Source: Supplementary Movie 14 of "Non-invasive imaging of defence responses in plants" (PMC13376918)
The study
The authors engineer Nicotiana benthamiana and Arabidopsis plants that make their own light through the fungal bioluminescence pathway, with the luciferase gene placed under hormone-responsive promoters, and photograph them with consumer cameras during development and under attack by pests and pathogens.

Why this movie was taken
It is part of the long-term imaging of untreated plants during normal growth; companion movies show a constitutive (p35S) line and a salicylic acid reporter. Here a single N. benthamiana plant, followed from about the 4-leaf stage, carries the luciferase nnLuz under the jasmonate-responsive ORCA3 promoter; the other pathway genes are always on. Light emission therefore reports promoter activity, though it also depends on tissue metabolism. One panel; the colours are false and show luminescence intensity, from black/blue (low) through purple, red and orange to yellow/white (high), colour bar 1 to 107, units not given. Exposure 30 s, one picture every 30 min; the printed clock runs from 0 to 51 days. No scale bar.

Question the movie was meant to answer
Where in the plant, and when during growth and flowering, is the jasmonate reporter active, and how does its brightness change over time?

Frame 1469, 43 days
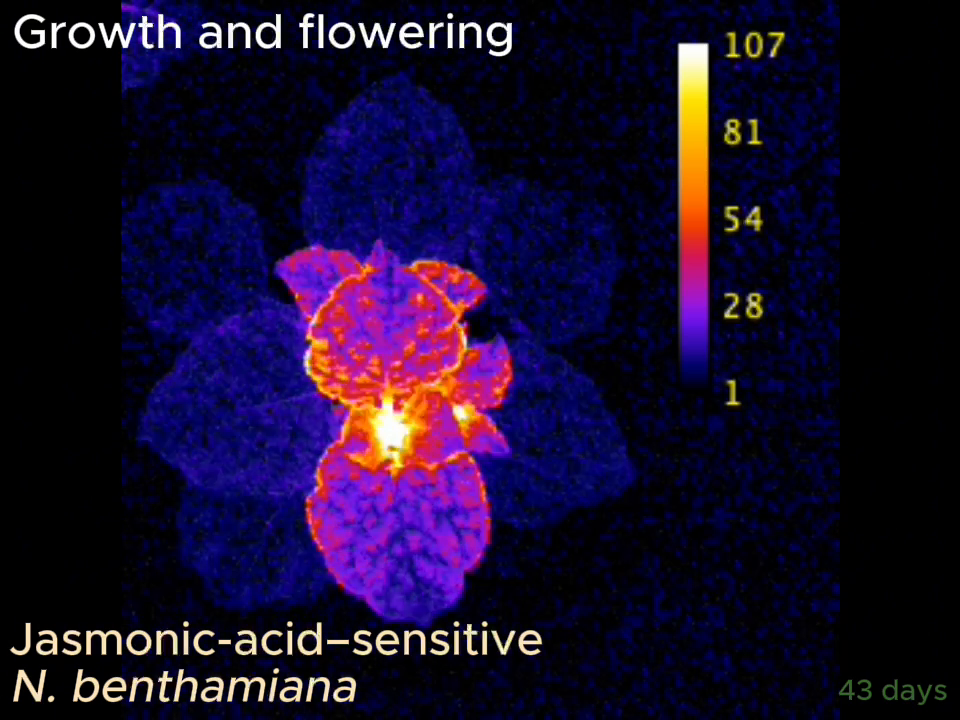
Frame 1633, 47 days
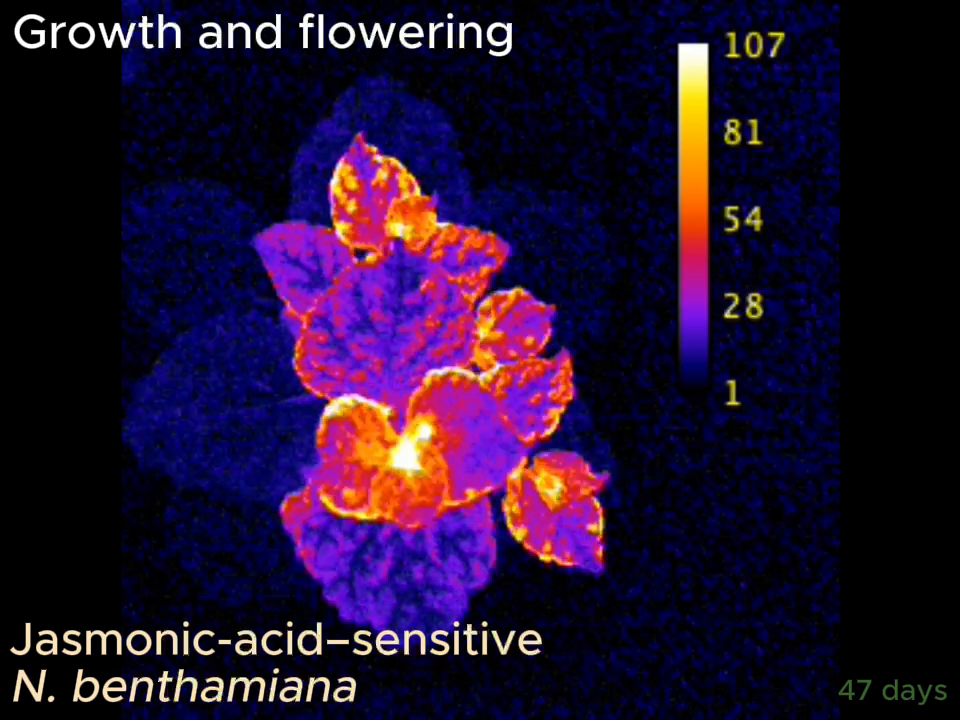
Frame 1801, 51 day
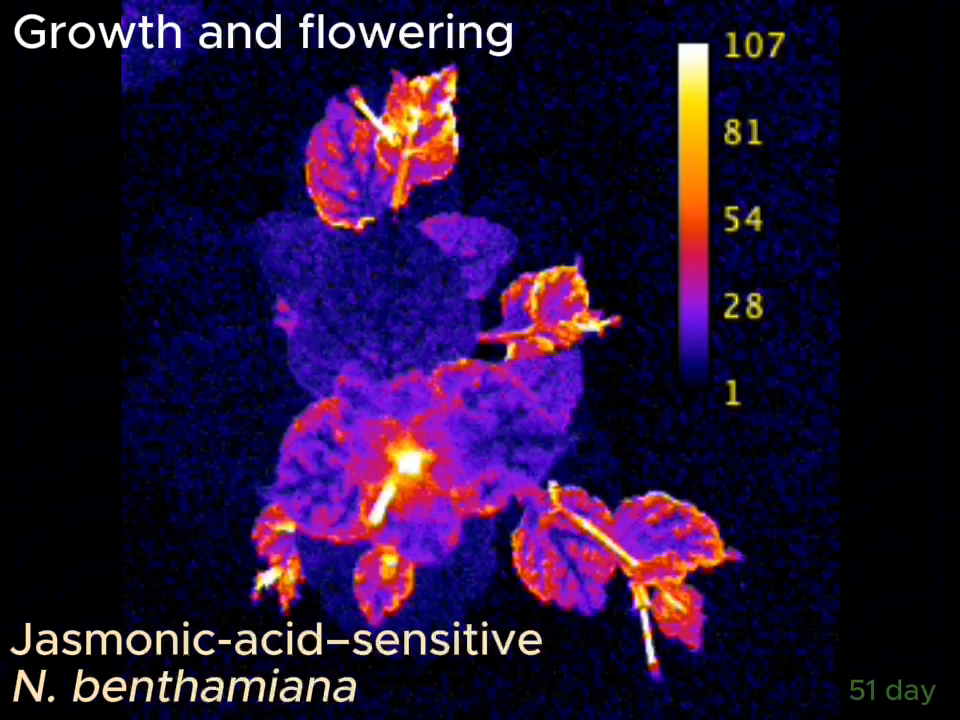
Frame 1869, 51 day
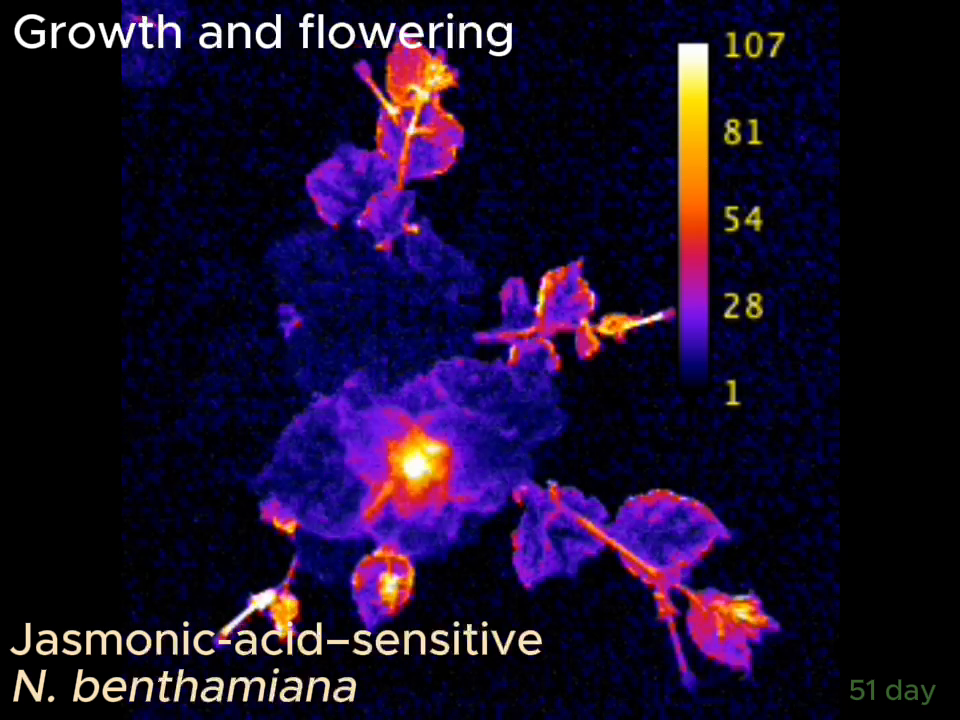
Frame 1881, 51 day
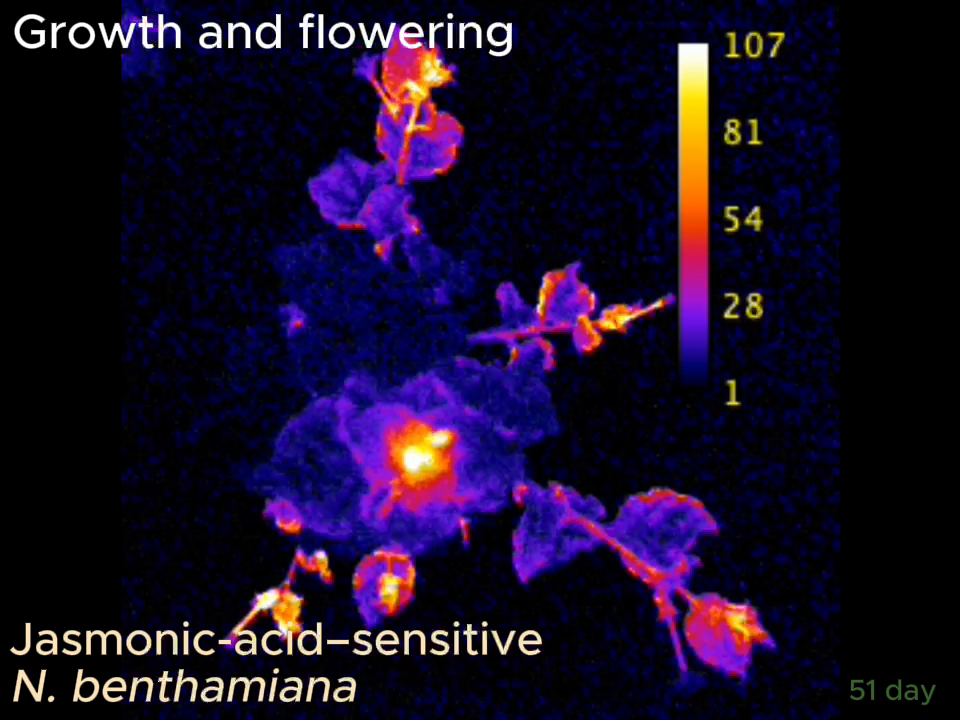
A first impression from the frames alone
Flower tubes emit strongly while free ends are dim, opposite to the constitutive flower. Seen: rods without blades emerge within about a day, with tubes near the top of the scale and some clearly dimmer free ends. At least two dim ends flare into corollas. According to the notes, the constitutive flower has a saturated tip on a dimmer tube, so the tip has enough luciferin and oxygen to glow. Established: jasmonate acts in stamen and flower development and has been linked to nectar secretion. Inference: promoter activity may be concentrated in the tube wall, or in stamens, style or nectary inside it. Clipped tube values prevent a true ratio.

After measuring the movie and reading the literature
Jasmonate reporter lights flower tubes, not petal lobes
In one glowing tobacco relative whose light reports a jasmonate-responsive gene switch, all four flowers measured had a bright tube and a dim petal-lobe end, while buds and freshly opened flowers of an always-on plant were the reverse; the authors already describe the bright tube and dim lobes.

The files cannot test whether jasmonate causes this pattern, or which tissue in the tube glows: there are no receptor mutants or dissected flowers. What can be tested is where light comes from.

A Nicotiana benthamiana flower is a long tube ending in a five-lobed limb. In the single jasmonate-reporter plant, four of four measured flowers are glowing rods with dimmer ends. Before opening, tubes read 94-104 of 107 and ends 25-64; many tube values are clipped, so the displayed ratio of 1.6-4.0 is a minimum. In two flowers the dim end opens into a corolla, and the contrast holds without clipping: 92 against 35, and 52 against 25.

The constitutive plant reverses this in four of four closed flowers, limb ends 807-832 of 850 over tubes 341-425, and in two of two at first opening. Both lines come from one luciferin-producing master line, so a closed limb can glow strongly if luciferase is present. Low ORCA3-promoter output in the limb is the best explanation (inference, about 75%).

One measurement narrows the claim. The control limb is bright when folded and dimmer when open, and weakens with age: in one flower, 771, 464, 777, 152, 787, 124 across successive states; at frame 1813 the open limb (median 111) equals its tube (106). 'Opposite' therefore applies to buds and young flowers, and limb dimming after opening is not specific to the jasmonate reporter. Nor is tube fading: a jasmonate tube falls from 100 to 26, but a control tube also falls, 371 to 197, while both plants decline. Folding should brighten the closed jasmonate end, so it does not explain its dimness. The 35S promoter's own tissue bias remains uncontrolled.

The clock freezes at '51 day' near frame 1761; the last 120 frames probably cover about 3.5 days, so emergence within a day is unsupported.

The paper reports the core: the text gives a bright tube in the mature flower and limbs that dim after opening, and Supplementary Figure 21 pictures both lines' flowers. Left over are that the limb end is dim before opening, and that the text's 'evenly distributed' control conflicts with the figure and Movie 13.

The authors acknowledge limited promoter specificity. Published work supports jasmonate action in anthers, filaments, nectaries and petals and measures it in whole flowers; I found no tube-versus-limb map in Nicotiana. The observation is sound for one plant, the promoter reading reasonable, and the result largely already in print.

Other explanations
1. Clipping or display artefact: 3%. Unclipped open flowers keep the pattern (2 of 2) and control buds reverse it (4 of 4).
2. Limb lacks luciferin or metabolic activity: about 5% as sole cause of the dim closed end, since control closed limbs saturate. More important after opening, about 30% as a contributor: the open control limb also dims, P1 464 to 152 to 124 at successive openings. Post-opening limb dimming is therefore not specific to pORCA3.
3. Tube fading as a jasmonate event: not supported. Control P3's tube also falls, 371 to 197, and both plants dim late with similar cycles.
4. Optical thickness: 35% as a contributor. Control limbs brighten about 1.7- to 6-fold when folded. Folding should brighten, not dim, the closed pORCA3 end, so it works against the observed pattern at the closed stage; a tube full of style and filaments could still look brighter.
5. 35S unusually strong in the limb: 35% as a contributor to 'opposite'; cannot by itself make the pORCA3 limb dimmer than its tube.
6. Non-jasmonate input to ORCA3 (STY/auxin, ethylene/ERF): about 40%; the peer-review file admits limited specificity.
7. Flower-age mismatch: 5% for closed flowers, larger for old open ones.

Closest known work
Nearest: PMC13376918, the source paper (opened): same flowers, bright tube and dim limb in words, both patterns pictured. Left as new: numbers, dimness before opening, the control's mismatch with 'evenly distributed', and the control limb's folding/age cycle.
PMC3585257 (opened, passages): N. attenuata JA and JA-Ile at four flower stages in whole homogenised flowers; no tube/limb split in passages read.
PMC3276552 (opened, passages): Arabidopsis jasmonate-dependent MYB21 in petals, filament apex, style, nectary; feedback lowers flower jasmonate as growth ends after opening. Different species and no tube.
PMC3991746 (opened, passages): NtCOI1 silencing causes male sterility and loss of nectar and floral anthocyanin; supports anther and nectary action, not tube wall.
PMC10927554 (opened, passages): petunia buds are the brightest tissue in constitutive autoluminescent plants; no tube/limb comparison in passages read.
PMC2824824 (search listing only): JA peaks before nectar secretion in Brassica.

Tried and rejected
Clipping as cause: rejected by unclipped open flowers. Colour inversion alone gave stepped values near red, probably video chroma, so luma was used as well. 'Within about a day': rejected, clock freezes. Tube dimming as a jasmonate event: rejected, a control tube dims too. A lasting reversal in the control: narrowed to closed and first-opening flowers after P1 lost it. Box medians for P3/P4 and P1 'tube' values at 1829 and 1853 in a check are contaminated by background or by the limb itself and are not used. Salicylate line as flower control: not usable. Searches for a jasmonate tube/limb map in Nicotiana found none.

